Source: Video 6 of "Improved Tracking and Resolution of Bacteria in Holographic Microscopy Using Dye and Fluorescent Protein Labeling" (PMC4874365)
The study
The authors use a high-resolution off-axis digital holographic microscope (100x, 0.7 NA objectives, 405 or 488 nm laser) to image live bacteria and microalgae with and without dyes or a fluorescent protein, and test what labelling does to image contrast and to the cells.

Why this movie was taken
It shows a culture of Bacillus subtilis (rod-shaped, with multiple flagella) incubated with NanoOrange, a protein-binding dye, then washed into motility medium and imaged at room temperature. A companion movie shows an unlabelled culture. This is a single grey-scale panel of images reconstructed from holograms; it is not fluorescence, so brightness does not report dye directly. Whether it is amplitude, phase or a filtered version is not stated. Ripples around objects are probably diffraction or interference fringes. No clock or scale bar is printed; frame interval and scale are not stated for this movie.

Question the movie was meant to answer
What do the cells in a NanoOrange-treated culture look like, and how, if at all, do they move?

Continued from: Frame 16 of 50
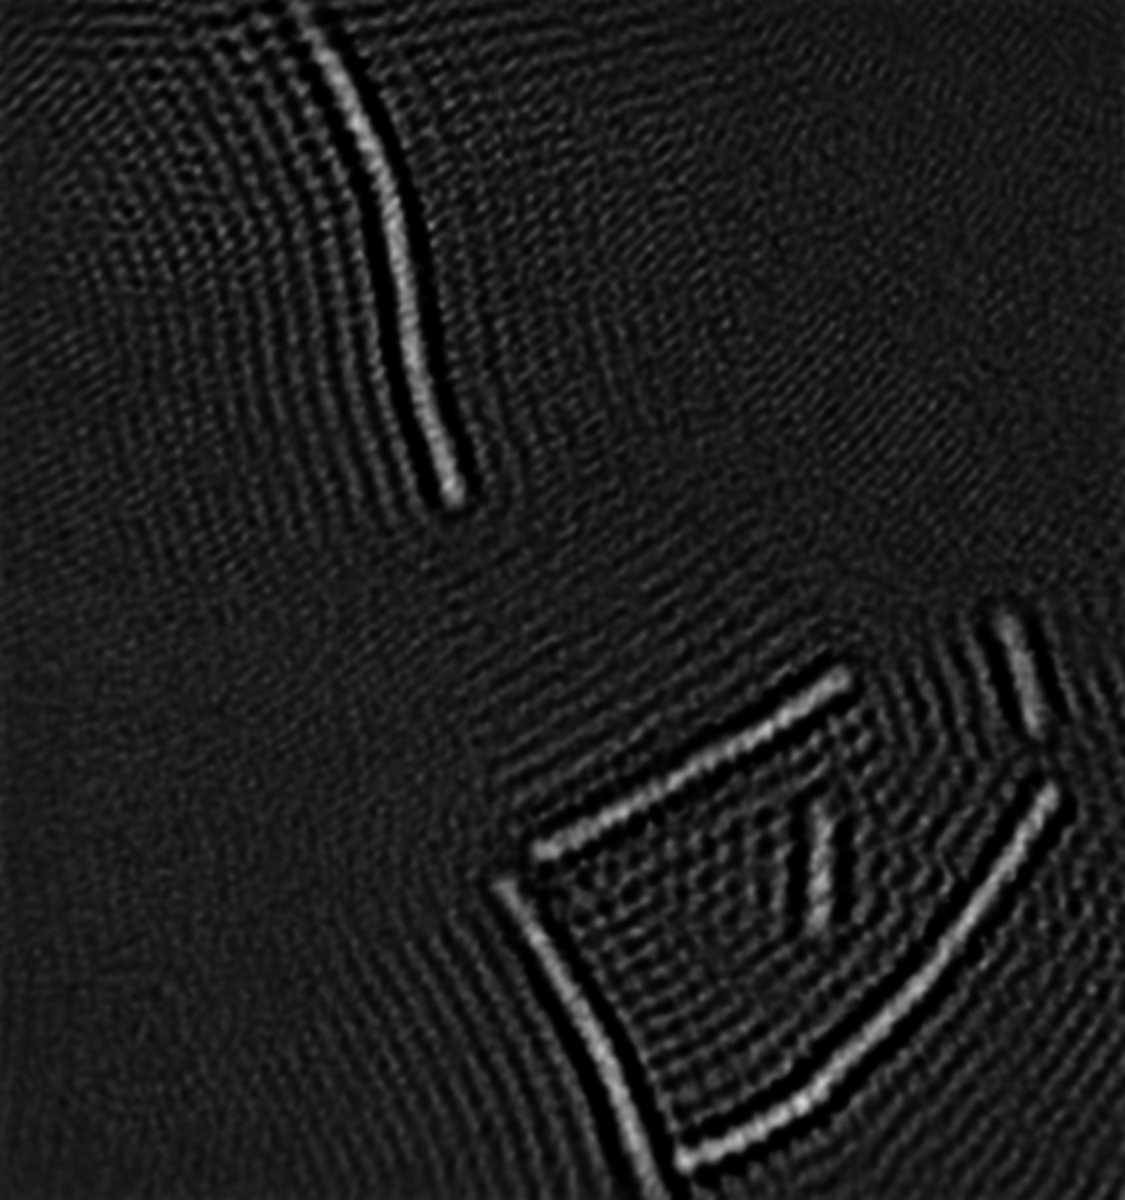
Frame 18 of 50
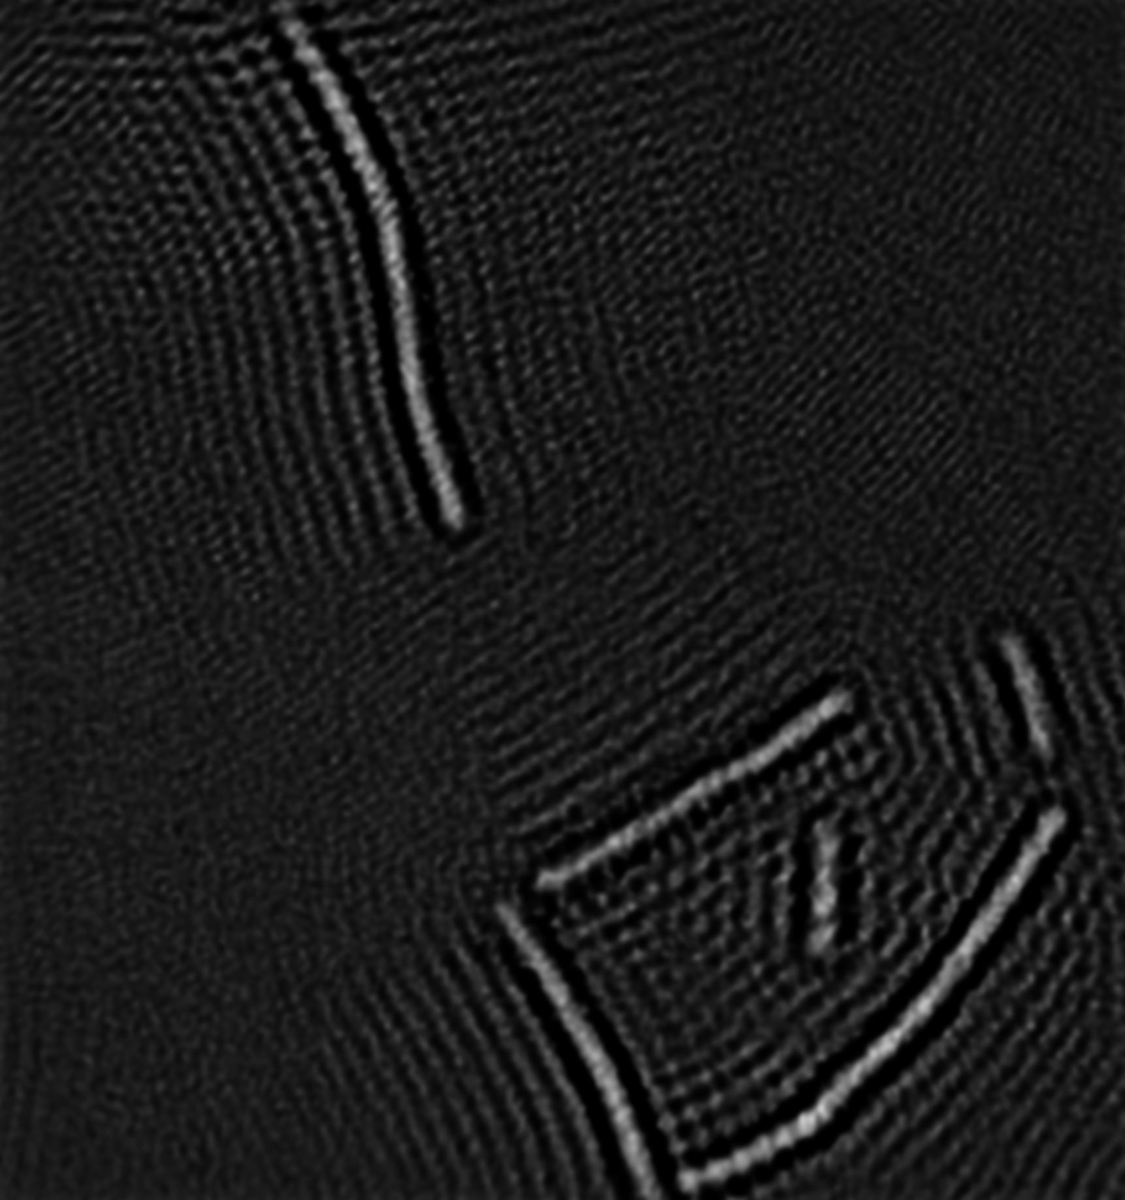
The cells still drift passively, carried by slow flow, and none shows a run or tumble. Over two similar steps, filaments and short rods move together by about one cell width, broadside for the upper angled filament and nearly lengthwise for the isolated one. The isolated filament now keeps up with the group or slightly leads it. Its earlier lag therefore came and went, as uneven flow or Brownian motion would allow, and its sideways offset is too small to exclude stage drift as part of the shared movement.

The upper angled filament turns by perhaps 1–2 degrees, its end at the corner moving slightly farther than its free end. The corner gap hardly changes, so sisters hinged at a partly split septum remain possible, but so do separate neighbours. This filament looks faintly wavy, probably from overlapping fringes, since its stiff wall should resist bending in such gentle flow. The weak short rod is patchy again, which has come and gone before and does not show septation.

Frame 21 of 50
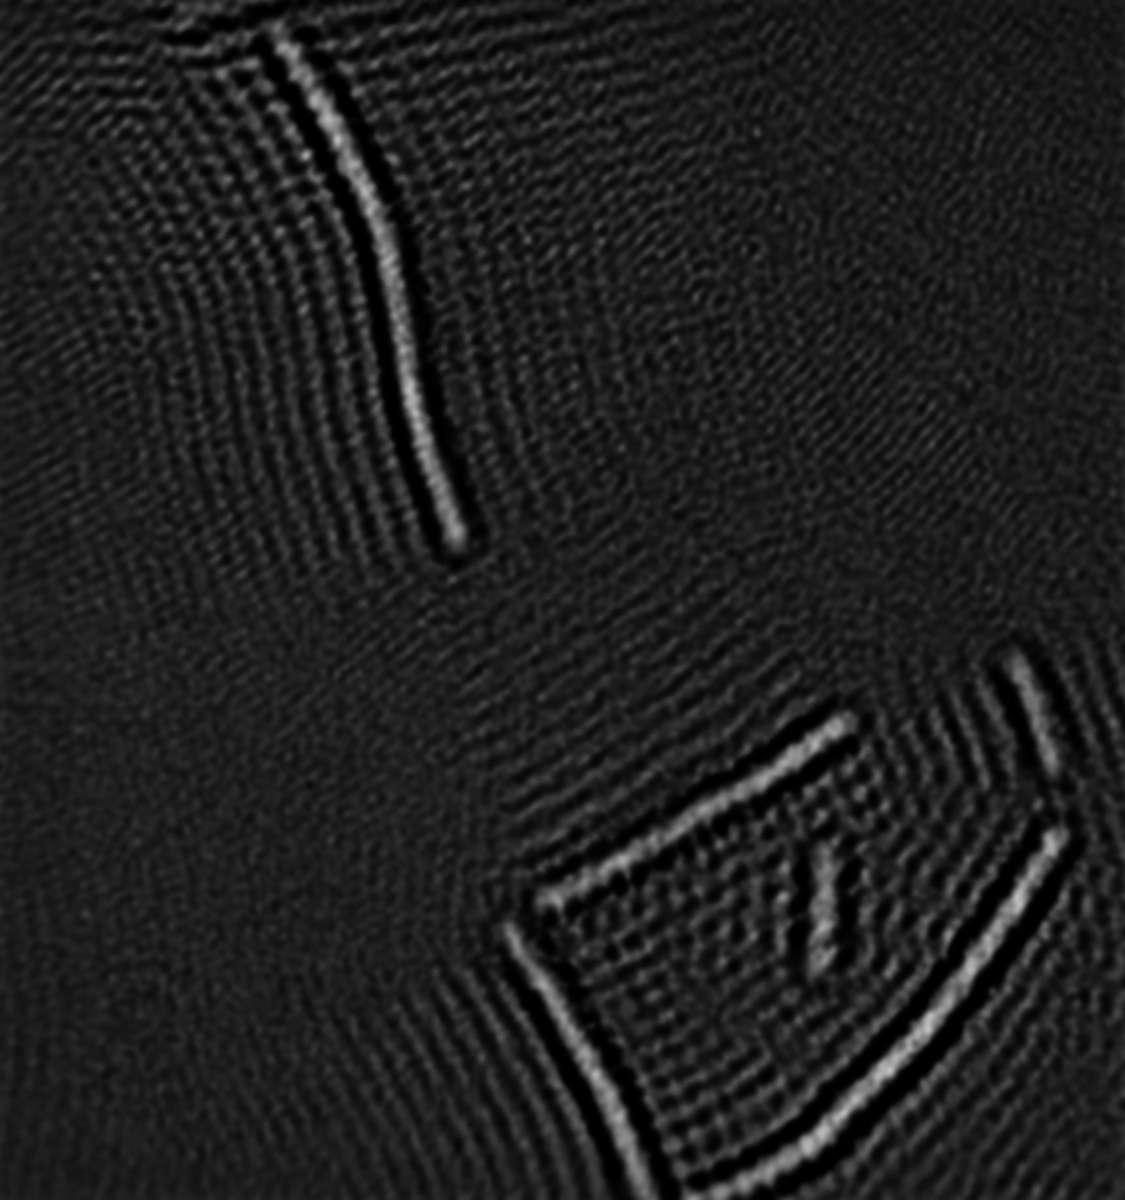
The cells remain passive, and slow flow still accounts for nearly all their movement. After another shared standstill, probably a repeated frame, the filaments and both short rods move together by a little under one cell width. The isolated filament now keeps pace with the group, mostly along its length. No rod runs or reverses, but the one outside the group goes on turning, by about two degrees, while it slips a little farther sideways past the facing filament. Its steady, slow turn looks like rotation in uneven flow; a tumble would probably be abrupt.

The upper angled filament may turn back by about a degree, its free end now moving slightly farther than its corner end. This cancels only part of its turn, since it still lies about three degrees from where it started. A gradual turn in flow, with small wobble or measurement error added, suits it better than wobble alone. The corner gap is nearly unchanged, so attachment between sisters remains unresolved. This filament also looks less wavy, supporting the view that its earlier waviness came from fringes rather than bending of the wall. No growth or division is visible.

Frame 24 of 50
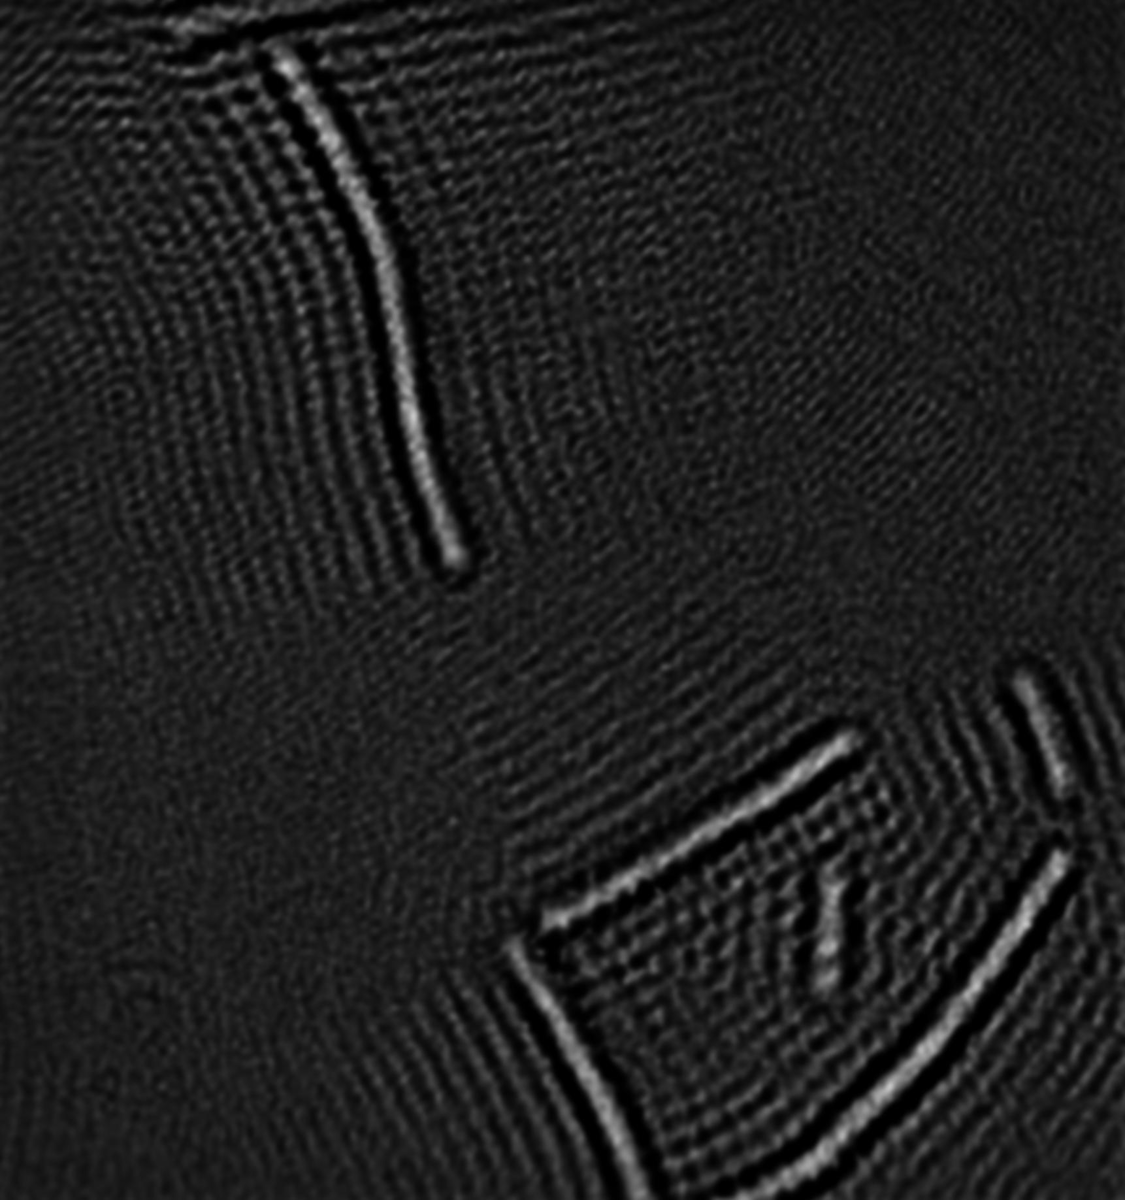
The cells are still carried passively by slow flow, and none swims. After another shared standstill, probably a repeated frame, the grouped filaments, both short rods and the isolated filament move together by a little under one cell width over two steps, whatever way they point.

The short rod outside the group continues its sideways slip, now about one and a half cell widths past the facing filament's end since the start, and has turned by about nine degrees. It makes no progress along its own axis relative to its neighbours, so uneven flow explains it better than flagellar thrust. The upper angled filament turns by about half a degree, its corner end moving slightly farther than its free end. Its turns now add up to about 3.5 degrees in one sense, more than wobble or measurement error should give, while the corner gap barely changes.

A dark border and stronger fringes beyond the far end of the isolated filament suggest that the same drift is bringing another long cell or chain into view, lying at a steep angle to it. The weak short rod is patchy again, with no reliable sign of a septum.

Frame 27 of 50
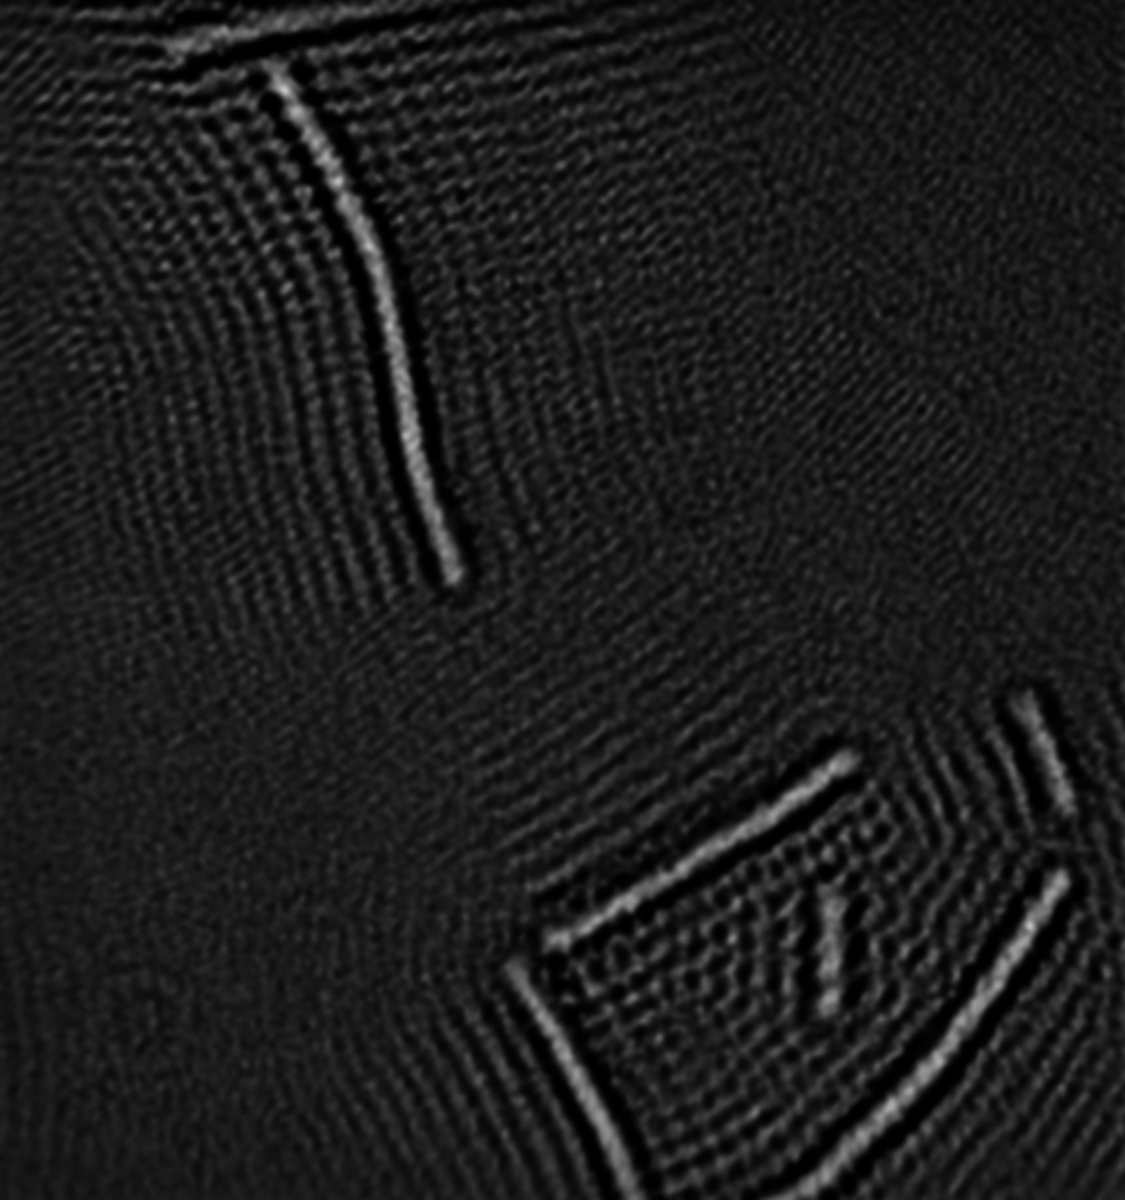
The cells are still carried passively by slow flow, and none swims. After another shared standstill, probably a repeated frame, filaments and short rods move together by a little under one cell width, whatever way they point.

The drift now brings part of the suspected new cell into view, a long rod or chain with one end visible and the rest beyond the field. This supports the earlier reading of its dark border and fringes. It travels at about the same rate as the isolated filament, keeping the small space between them, so it too shows no sign of its own thrust. The filament's end faces the newcomer's side, some way in from its tip. That is not the end-to-end layout expected of sisters hinged at a partly split septum, so they are more likely neighbours drifting close together, perhaps at different depths.

The angled pair's corner gap changes too little to show separation, and no growth or division is visible.

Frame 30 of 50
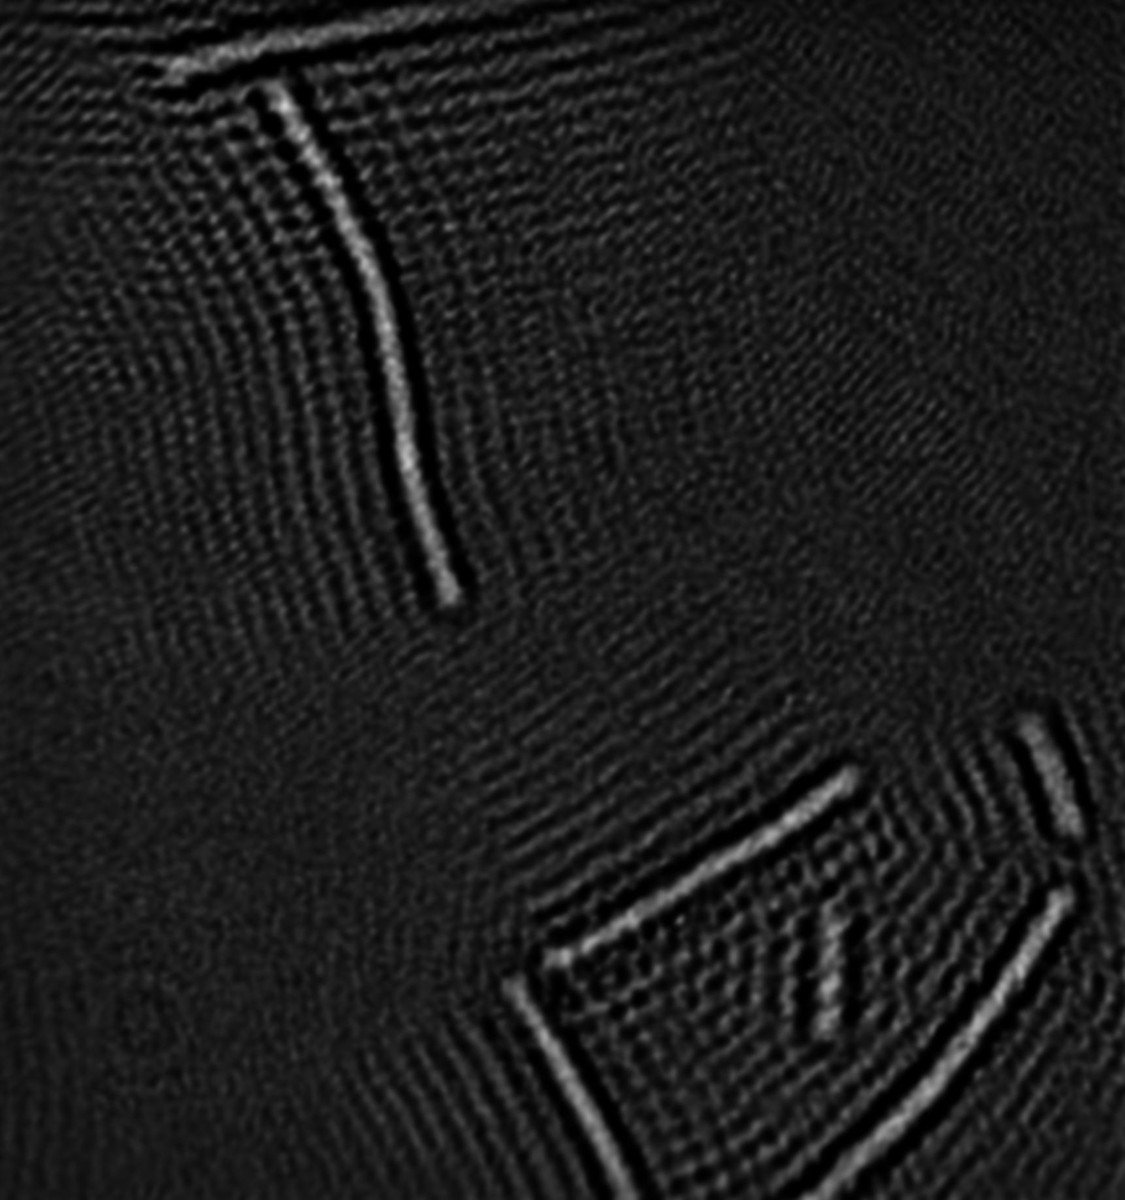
The cells still drift passively, and slow flow remains the best explanation. After another shared standstill, probably a repeated frame, filaments and rods again move together by about one cell width, broadside for the upper angled filament and nearly lengthwise for the isolated one.

The short rod outside the group may gain a fraction of a cell width on the facing filament, roughly along its own axis. So small a lead, with no change of heading, fits uneven flow or measurement error better than flagellar thrust. This rod also looks broader, more likely from a change in depth or focus than from swelling.

The drift exposes more of the newcomer, supporting a long filament or chain, though its full length remains hidden. It advances nearly broadside at about the same rate as the isolated filament and keeps a gap from it, consistent with separate neighbours. The angled pair's corner gap is unchanged, and no growth or division is visible.

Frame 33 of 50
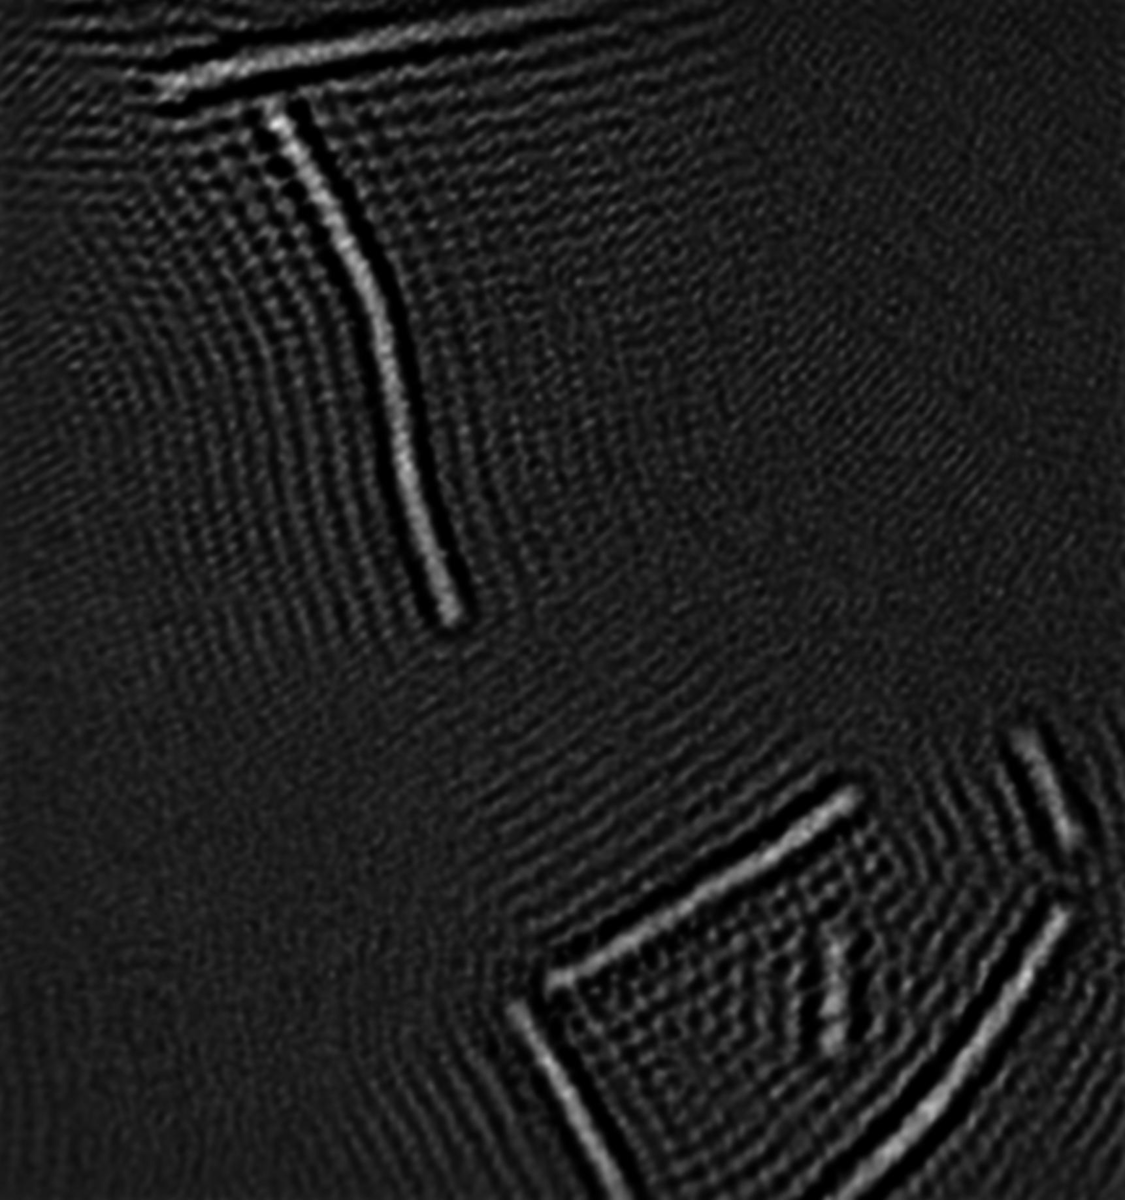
The cells remain passive, carried by slow flow, and none swims. After another shared standstill, probably a repeated frame, the grouped filaments move together by a little under one cell width, still with no relation to the way each body points.

The short rod outside the group now falls slightly behind the facing filament, reversing its earlier small gain, and shifts back sideways a little. A lead that reverses in this way suits uneven flow or Brownian motion, not a working flagellar bundle. It also looks slimmer again, supporting a change in depth or focus over swelling.

The newcomer gains slightly on the isolated filament, so the space between them seems to narrow by a fraction of a cell width. A small shift like this suits separate neighbours in uneven flow, though it is too slight to exclude an attachment. The angled pair keeps its corner gap, and its upper filament turns by less than half a degree. No growth or division is visible.

